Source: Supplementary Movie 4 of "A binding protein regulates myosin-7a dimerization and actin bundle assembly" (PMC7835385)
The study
The authors work on Drosophila myosin-7a, an actin-based motor, and M7BP, a protein picked up in a yeast two-hybrid screen using the end of the myosin-7a tail as bait. They study the two with purified proteins and in living cells.

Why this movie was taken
It is part of the live-cell work. Cultured Drosophila S2 cells were transfected with both GFP-myosin-7a (green) and M7BP-mCherry (red); places where both signals are strong look yellow. Actin is not labelled. Cells were plated on concanavalin A-coated glass about 48 h after transfection and imaged 1-3 h after they adhered. Two panels are shown side by side, each with its own clock and scale bar; the text does not say how they differ, and they appear to be two example cells at different magnification. The exact microscope mode for this movie is not stated (confocal or Airyscan is likely). One frame every 8 s, 0 to 792 s (about 13 min). Scale bars 5 µm.

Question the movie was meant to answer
When both proteins are expressed together, where is each one in the cell, how do they move over time, and what do the cell's interior and edge look like?

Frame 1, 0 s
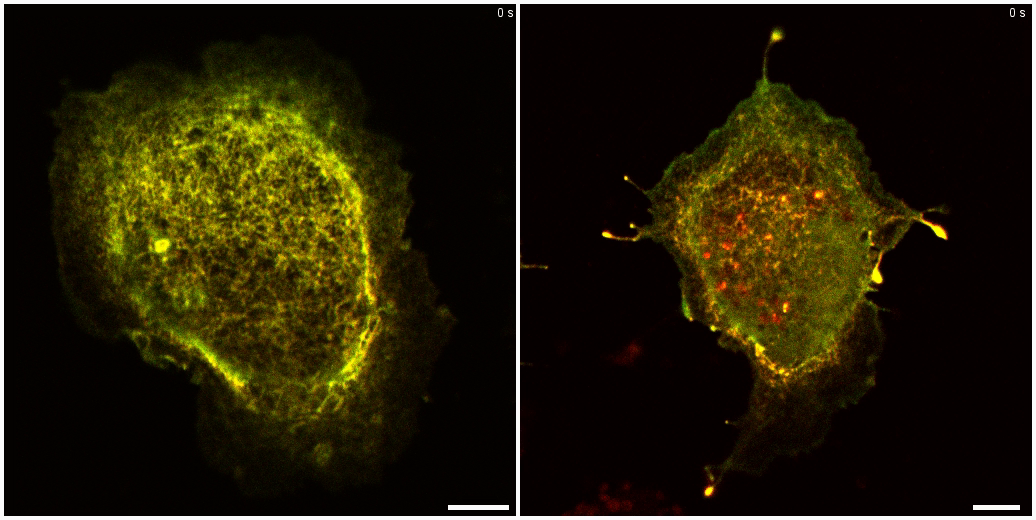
Myosin-7a is a motor that walks along actin toward the filaments' barbed ends, which face the plasma membrane in protrusions. In other work, its tail can fold back and keep the motor inactive (PMC12402077), and M7BP pairs purified Drosophila myosin-7a into a slow walker of about 8 nm/s (PMC12125552). These S2 cells carry both proteins and are spreading on concanavalin A; the movie asks where the two go together.

At the start, both proteins are already organised rather than evenly dissolved. In the more magnified cell they overlap in a fine mesh across the central region and concentrate in a band where the thick cell body meets the thin, dimmer peripheral lamella. The mesh is probably cortical actin, though actin is unlabelled and membrane networks could look similar. One compact, strongly double-labelled body may be a vesicle or an aggregate.

The second cell extends several thin, filopodia-like processes whose swollen tips hold both proteins, as expected if active motors collect at barbed ends; a single frame cannot show transport. The match is not complete. Its interior contains puncta dominated by M7BP, perhaps endosomes or lysosomes, whereas its margin opposite the tail and a thin fold on one flank are richer in myosin-7a.

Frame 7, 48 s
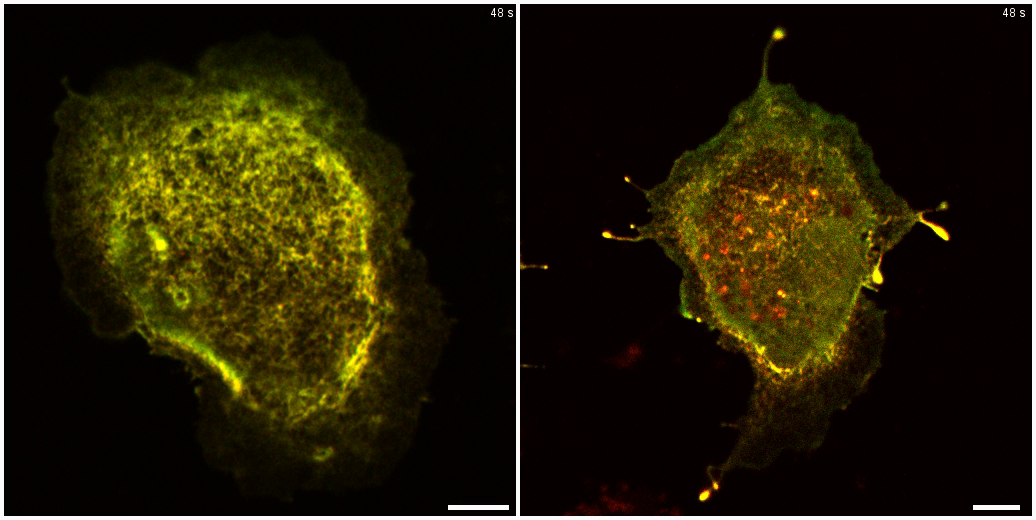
Both proteins stay together on a scaffold that is itself being remodelled and moved. In the more magnified cell, the strands of the central mesh are replaced over roughly 20-40 s, yet the mesh as a whole and the band around the cell body persist and the centre does not drift. Around the whole perimeter, fine double-labelled features in the lamella creep inward at about 11 nm/s while the margin stays put. That is how a retrograde-flowing actin network looks, with the two proteins riding on it; actin itself is unlabelled.

Near the cell's concave edge, a diffuse double-labelled patch resolves within about 16-24 s into a ring roughly 1.5 µm across, which then persists. It may be an actin-coated vacuole or macropinosome, or one coming into focus. The compact body nearby grows a short extension, so it is probably not a rigid aggregate. The looped ruffles along that edge flatten back.

In the second cell, the tips keep both proteins while the processes barely change length, suggesting stable retention there. The M7BP-rich puncta and the myosin-7a-rich fold on one flank remain distinct.

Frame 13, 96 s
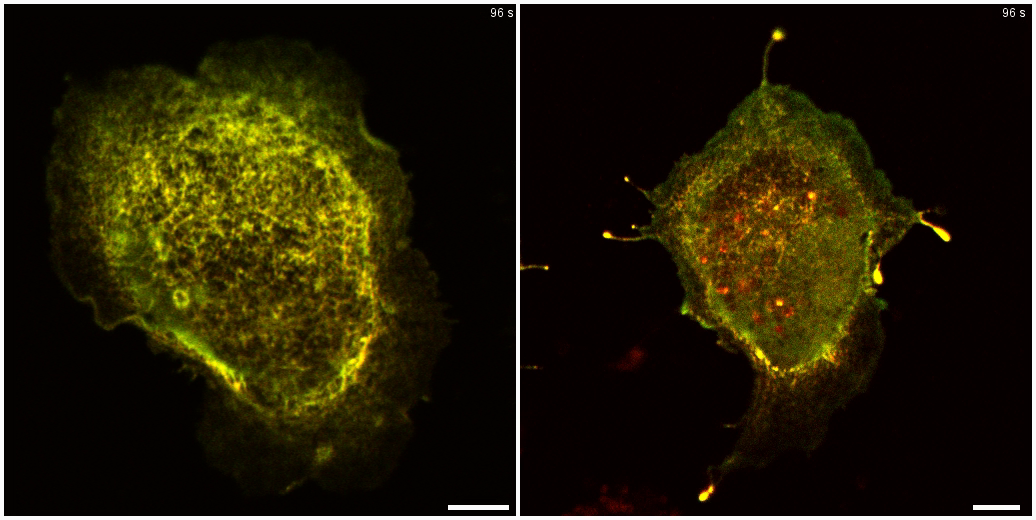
Both proteins can leave a structure quickly while holding on to others. In the more magnified cell, the compact double-labelled body stays strong until about 72 s, then shrinks and is only a faint remnant by 88-96 s. That supports a transient assembly, perhaps an actin patch or vesicle coat coming apart, over a stable aggregate, though it could also have left the focal plane. The nearby ring stays in focus with its label, so a focus shift of the whole cell is less likely.

The central mesh opens into more distinct strands and larger gaps, with myosin-7a and M7BP still together, as if the cortex beneath them were being rebundled or thinned. The inward creep of lamella features continues at about 11 nm/s. Part of the lamella margin draws in, and along the concave side a thin labelled rim appears, probably folding membrane.

In the second cell, most tips are retained. The thinner of two side-by-side processes dims after about 56 s and its tip is lost, but by 96 s a blurred, double-labelled spot is back in the same place, so it probably swung out of focus. The paired bulbs on the tail come together by 96 s. A small fold at the corner of the tail's lamella is richer in myosin-7a than its surroundings.

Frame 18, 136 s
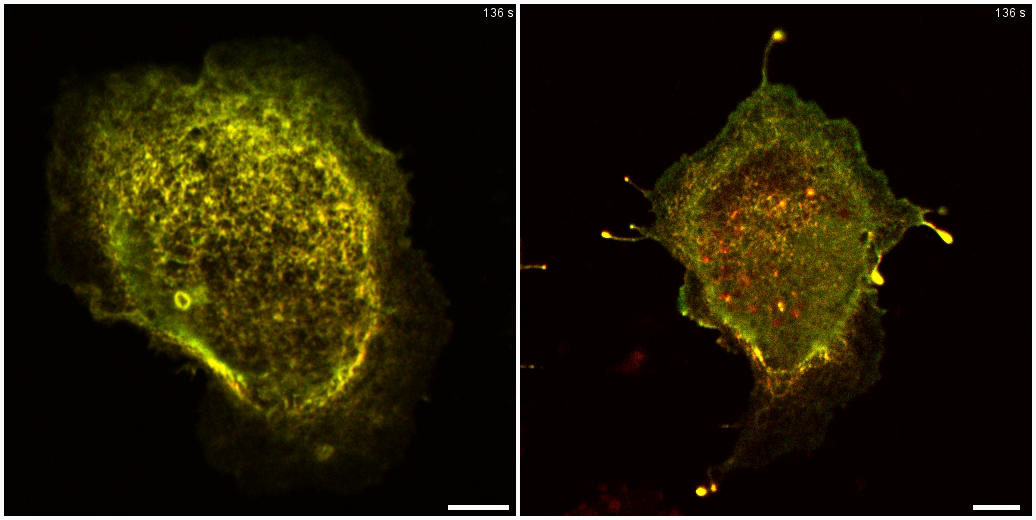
Myosin-7a and M7BP are moving together toward the tips of the filopodia-like processes. Along the shafts in the second cell, faint beads carrying both proteins advance tipward at about 10-20 nm/s while the tips themselves stay put. Slow, partner-paired motors would move this way; in other work myosin-7a with M7BP walks at about 8 nm/s on actin (PMC12125552). The beads cannot be resolved into single motors, so travel with membrane or another carrier remains possible.

The thin tip beside the thick side process is blurred at first and becomes sharp near 128 s. It returns as a formed tip with no visible outgrowth, which suits swinging through focus, though rapid regrowth is possible. The joined bulbs on the tail also separate again, consistent with two neighbouring tips flexing rather than fusing. At the tail's base, the double-labelled band loosens into fine strands reaching into the tail, probably actin or membrane being rearranged there.

In the more magnified cell, the mesh keeps turning over, while the ring gains a brighter, sharper rim around its lumen. Both proteins remain on that rim, favouring a labelled vacuole or macropinosome over a solid actin patch; a small focus change could also sharpen it. The M7BP-rich puncta remain distinct.

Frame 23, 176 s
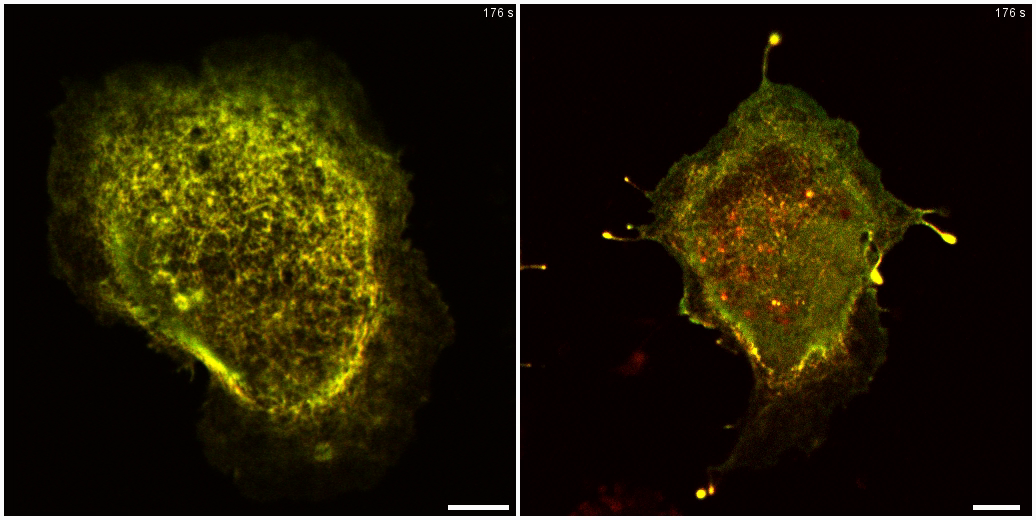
The labelled ring in the more magnified cell is closing and gaining label. Myosin-7a and M7BP brighten together on its rim while the lumen narrows from about 144 s and is small by 176 s, and the hazy patch beside it becomes more compact. A vacuole or macropinosome losing volume while its coat thickens would look like this, and contraction of a surrounding actin shell could contribute. A small vesicle drifting through the focal plane could also narrow this way, though the nearby mesh stays sharp. Small unlabelled holes with faint rims become clearer along the concave edge, so not every vacuole-like compartment carries a strong coat of the two proteins.

The mesh between the ring and the cell centre gathers into brighter, looped strands, continuing its remodelling.

In the second cell, the process opposite the tail begins to shorten, its bulb moving inward by about a quarter of a micrometre with both proteins aboard, even as beads on its shaft still travel tipward at about 20 nm/s. Delivery to a tip and growth of the process are therefore separable. The thin tip beside the thick side process brightens until about 152 s, then dims again, which favours movement through focus over repeated loss and regrowth. The strands at the tail's base fade, so that loosening was transient.

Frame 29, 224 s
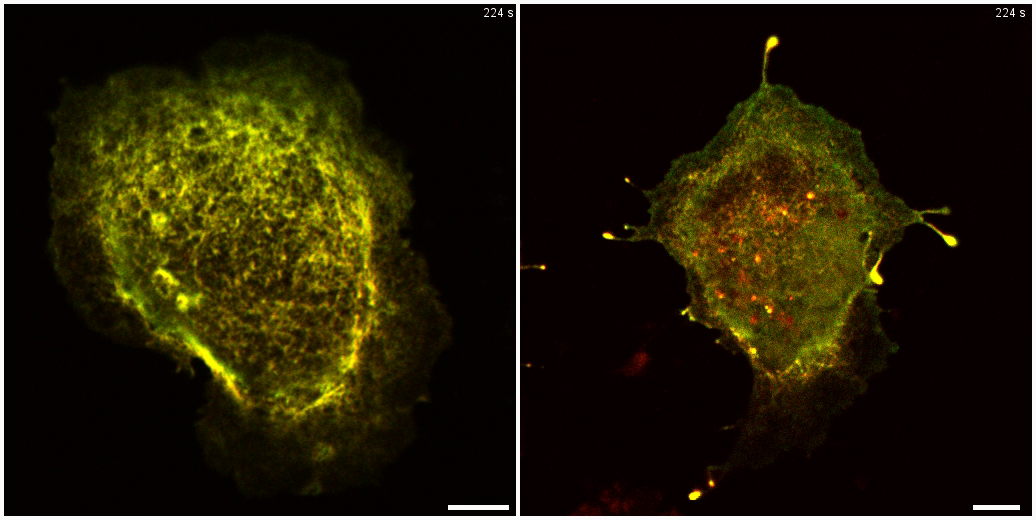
Myosin-7a and M7BP are being recruited together to more of the vacuole-like structures near the concave edge of the more magnified cell. A loose double-labelled patch above the ring is still diffuse at 200 s and gathers into a compact body, about 1 µm across, by about 216-224 s. The nearby strand brightens into an arc and closes most of the way around a dark centre, perhaps a coat forming around a vesicle. Local actin assembly could bring in both proteins, but a vesicle moving into focus could look similar. The original ring is now a bright body with a small notch of lumen, so closure is nearly complete.

The looped central strands disperse into a finer mesh, while the lower band resolves into straighter bundles, probably actin being realigned.

In the second cell, the process opposite the tail keeps shortening, at roughly 8 nm/s, and its bulb elongates down the shaft, whereas the thick side process has lengthened slightly since 144 s; both keep both proteins. Shaft beads still move tipward, at about 10-25 nm/s. The thin tip beside the thick side process becomes clear again from 208 s, supporting repeated movement through focus. The tail's end bulb shifts outward from its neighbour and keeps both proteins.

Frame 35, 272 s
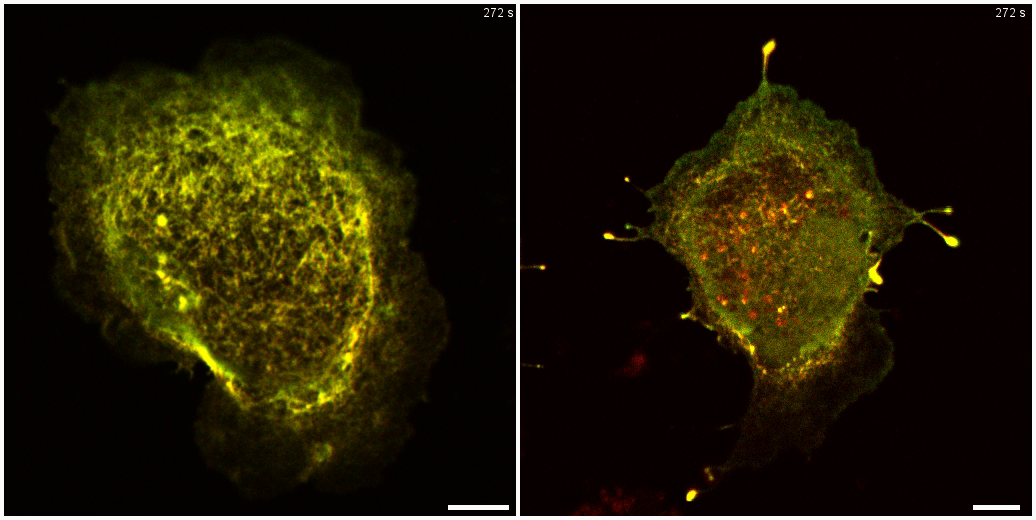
Myosin-7a and M7BP remain together while the assemblies they mark near the concave edge of the more magnified cell take different courses. The roughly 1 µm body tightens into a smaller, brighter, rounder spot by about 240-248 s and then holds, as expected if a loose actin patch or vesicle coat compacts, although better focus could contribute. The neighbouring arc instead breaks into beads and short branches, which weakens my suggestion of a coat forming around a vesicle; a rearranging actin or membrane strand now fits better. The original ring loses the last of its notch after about 256 s and is solid by 272 s, so its lumen has closed.

The central mesh coarsens again into separate strands with wider gaps, and the lower band loses its straight bundle for a looped rim, so that alignment was short-lived. This probably reflects continuing rearrangement of the cortex.

In the second cell, the process opposite the tail goes on shortening and is now about 1 µm shorter than at 144 s, with both proteins concentrated in its elongated bulb. The lamella at the tail's base does the opposite and pushes out by about 1 µm behind a margin richer in myosin-7a. Beads on the other shafts still move tipward. The M7BP-rich puncta stay distinct.

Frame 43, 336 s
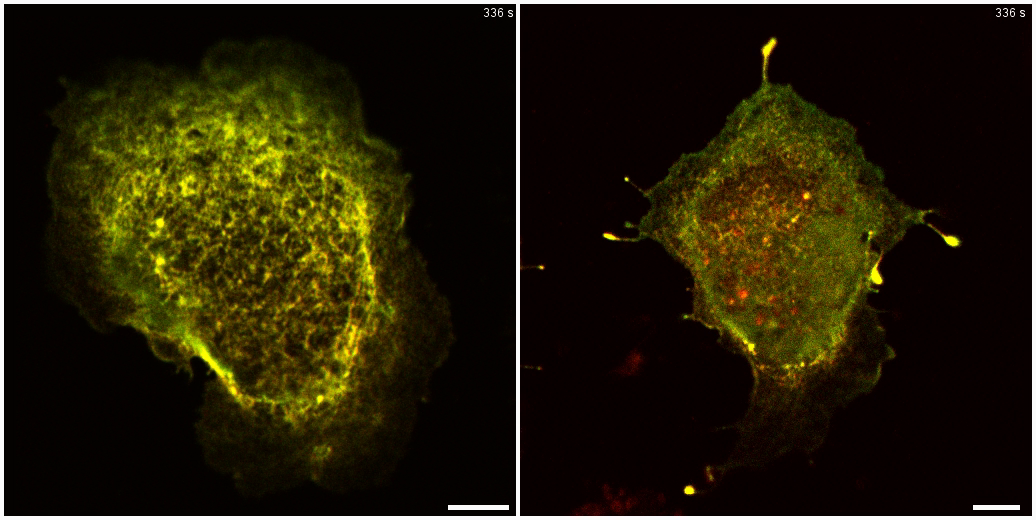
Myosin-7a and M7BP are leaving the concave-edge assemblies of the more magnified cell together. The former ring, now solid, shrinks to a patch by about 304 s, then a dot, and is almost gone by 336 s; the compact body above it also shrinks and dims from about 320 s, and the beaded strand thins. Actin disassembly or coat loss would release both proteins, though vesicles leaving the focal plane could contribute. The nearby mesh remains sharp, arguing against whole-cell defocus.

The band opposite separates into roughly parallel strands from about 304 s, probably loosening cortical bundles. Along the concave side, the lamella raises a thin, curved rim, consistent with a small ruffle.

In the second cell, the process opposite the tail stops shortening near 290 s and begins to lengthen again, its label now spread from the bulb into the upper shaft. The thinner of two tips on the side process fades by about 304 s, leaving a short stub, while its thick neighbour keeps both proteins; bending out of focus, as before, fits best. The lamella beside the tail's base reaches furthest at about 290-310 s, nearly 2 µm beyond its earlier margin, and then folds, its edge brightening as it starts to draw back.

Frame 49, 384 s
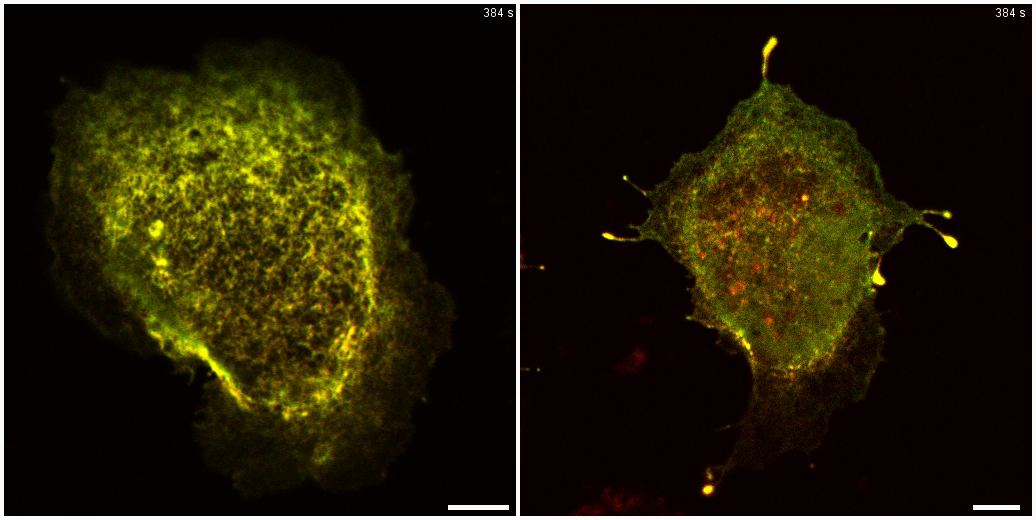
Myosin-7a and M7BP are reassembling together at a site they seemed to be leaving. Near the concave edge of the more magnified cell, the compact double-labelled body gains a hooked extension from about 344-352 s and by 384 s forms a small, incomplete ring around a dim centre. The beaded cluster beneath it persists. My reading of release as a lasting loss was therefore too strong; repeated coating of a vesicle, or local actin assembly, fits better, although a vesicle rolling through focus could look the same. The looped ruffle along that side folds back into a brighter, crumpled rim by about 352-360 s, while the parallel strands of the opposite band draw closer together.

In the second cell, the missing thin tip on the side process returns faintly at 376 s and clearly at 384 s, already carrying both proteins. This again favours bending out of focus. The process opposite the tail slowly lengthens with both proteins still at its tip. The folded lamella beside the tail's base withdraws by about 1.5 µm, back to its earlier margin, so that protrusion lasted only a few minutes. The tail's end bulb swings back toward its neighbour without losing label.

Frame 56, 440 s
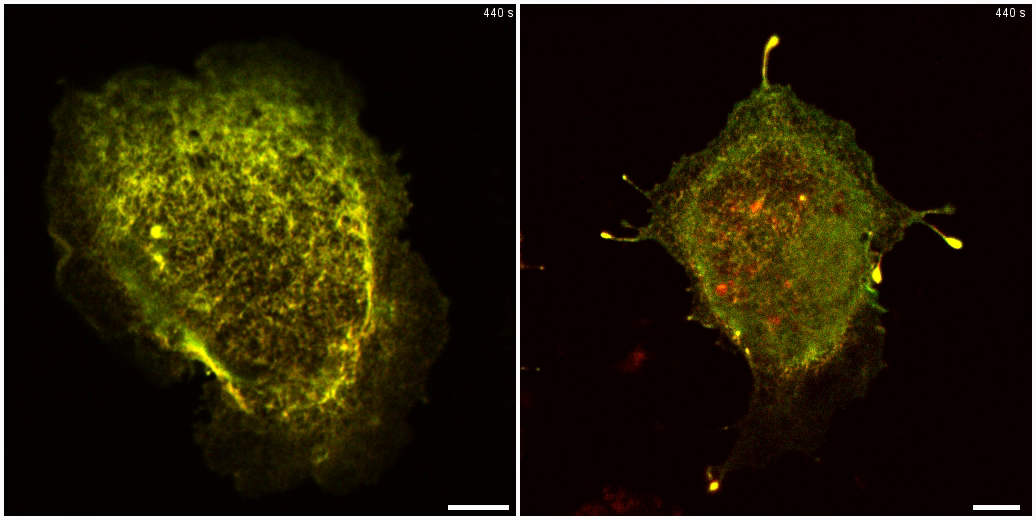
Myosin-7a and M7BP part company most clearly here at one fold of the second cell. Beside the bulb near the tail's base, a small membrane fold appears from about 400 s and by 424-440 s is a spiky rim dominated by myosin-7a, whereas the neighbouring bulb keeps both. It resembles the myosin-7a-rich flank fold and lamella edges seen earlier, so the motor can probably occupy thin, freshly folded margins without matching M7BP, although fast movement between channel exposures could exaggerate the mismatch. Inside, M7BP-rich puncta become larger and brighter by 432-440 s, perhaps endosomes clustering or entering focus. The thin side tip dims again at 440 s, as in its earlier excursions.

In the more magnified cell, the small incomplete ring fills in by about 400-416 s and persists as a round, double-labelled body. Closure around a shrinking lumen or compaction of an actin patch could do this, as could a vesicle shifting through focus. The beaded cluster below condenses into a short strand, the opposite band tightens into a thin, continuous bundle, and the outer lamella raises a curved rim from about 416 s, probably a ruffle.

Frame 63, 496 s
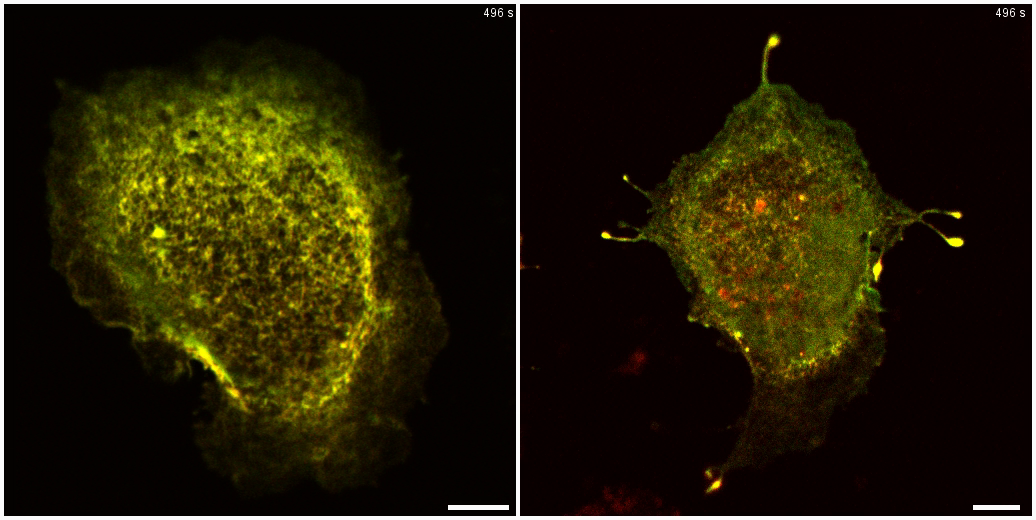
Myosin-7a and M7BP are leaving a second small vacuole-like compartment together. Deeper along the concave side of the more magnified cell, they outline a ring with a clear lumen at 448-456 s; its rim then fades and the lumen disappears, leaving a faint dot by 496 s. Coat loss or shrinkage fits, as does a vesicle leaving focus. The strand beneath the compact body also disperses into the mesh, while the body itself keeps both proteins and becomes angular, so these assemblies turn over independently.

The opposite band loosens from a continuous bundle into several beaded strands and the central mesh becomes finer, probably as cortical actin is rearranged. The lamella's curved rim now lies closer to its margin, consistent with a ruffle unfolding.

In the second cell, the myosin-7a-rich fold persists with changing shape, making a channel-timing mismatch less likely. The thin side tip returns by 488 s already double-labelled, again favouring bending through focus. The enlarged M7BP-rich puncta mostly become smaller or dimmer.

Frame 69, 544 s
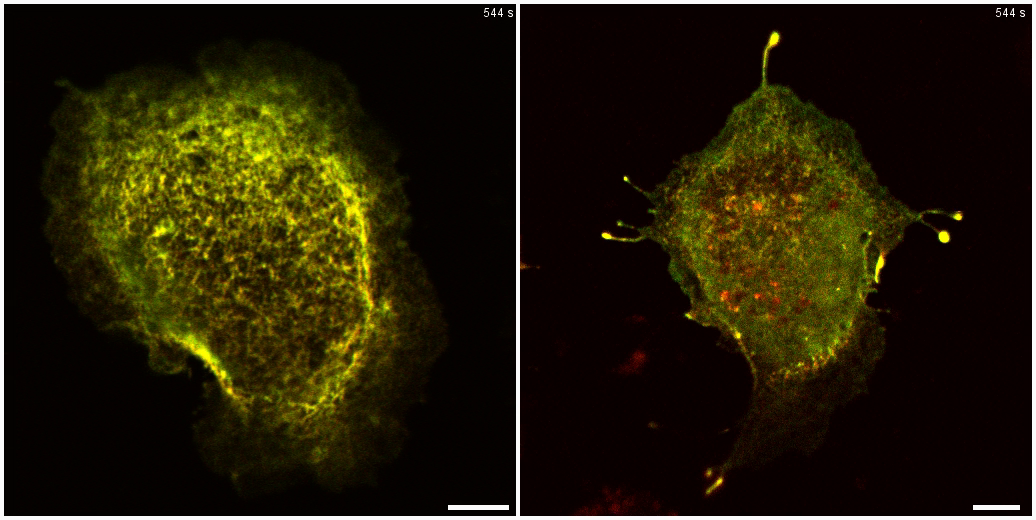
Myosin-7a and M7BP are redistributing together as the more magnified cell's scaffold coarsens. The compact double-labelled body stays angular until about 512 s, turns irregular by 520 s, and by 544 s has opened into a branched hook. That fits a loosening actin patch or membrane assembly better than a stable vesicle, though rotation through focus could contribute. From about 520 s the fine central mesh becomes longer, branched strands with wider gaps, while the band opposite the concave edge sharpens into a nearly continuous bundle, probably cortical actin being regathered. A looped ruffle bulges from the concave notch.

In the second cell, the thicker of the paired side tips swings inward by over 1 µm, mostly after 528 s, and its thin neighbour curls in toward it. Both keep both proteins while the thick one's shaft fades, suggesting the process bends out of plane rather than simply retracting. The myosin-7a-rich fold largely subsides, but another appears on the opposite flank, where one stood at the start, strengthening the idea that the motor can enter membrane folds without matching M7BP.

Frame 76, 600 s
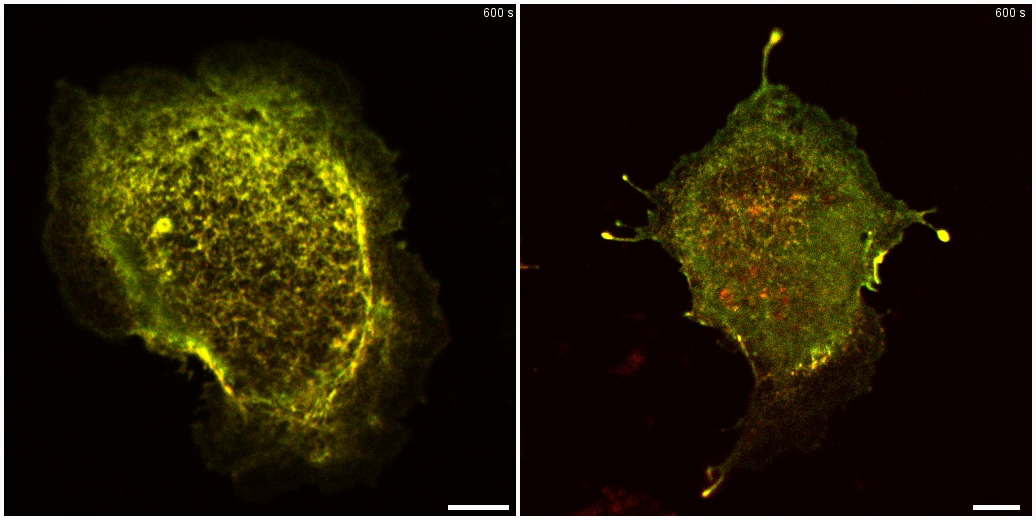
Myosin-7a and M7BP reassemble together around a small compartment in the more magnified cell. The branched hook near the concave edge rounds up and by 576 s forms a closed ring, a little over 1 µm across, with a small lumen that persists to 600 s while its rim brightens. This revives the coated vacuole or macropinosome that I had judged less likely than a loosening patch; an actin shell closing around it would fit, as would a vesicle turning through focus. The looped ruffle at the concave notch collapses into a low, crumpled rim by about 576 s, whereas the opposite band stays bundled.

In the second cell, the thin side tip swings away from its thick neighbour, blurs from 560 s and is lost by 592 s, leaving a stub; the neighbour keeps both proteins. Its several earlier disappearances favour another excursion out of focus over retraction. A short tip on the opposite flank flickers in the same way. The process opposite the tail keeps lengthening with both proteins at its tip. The nearby fold becomes hooked, and parts of it are richer in myosin-7a, again suggesting incomplete coupling. The tail's two bulbs become linked along one thin process, and most M7BP-rich puncta dim.

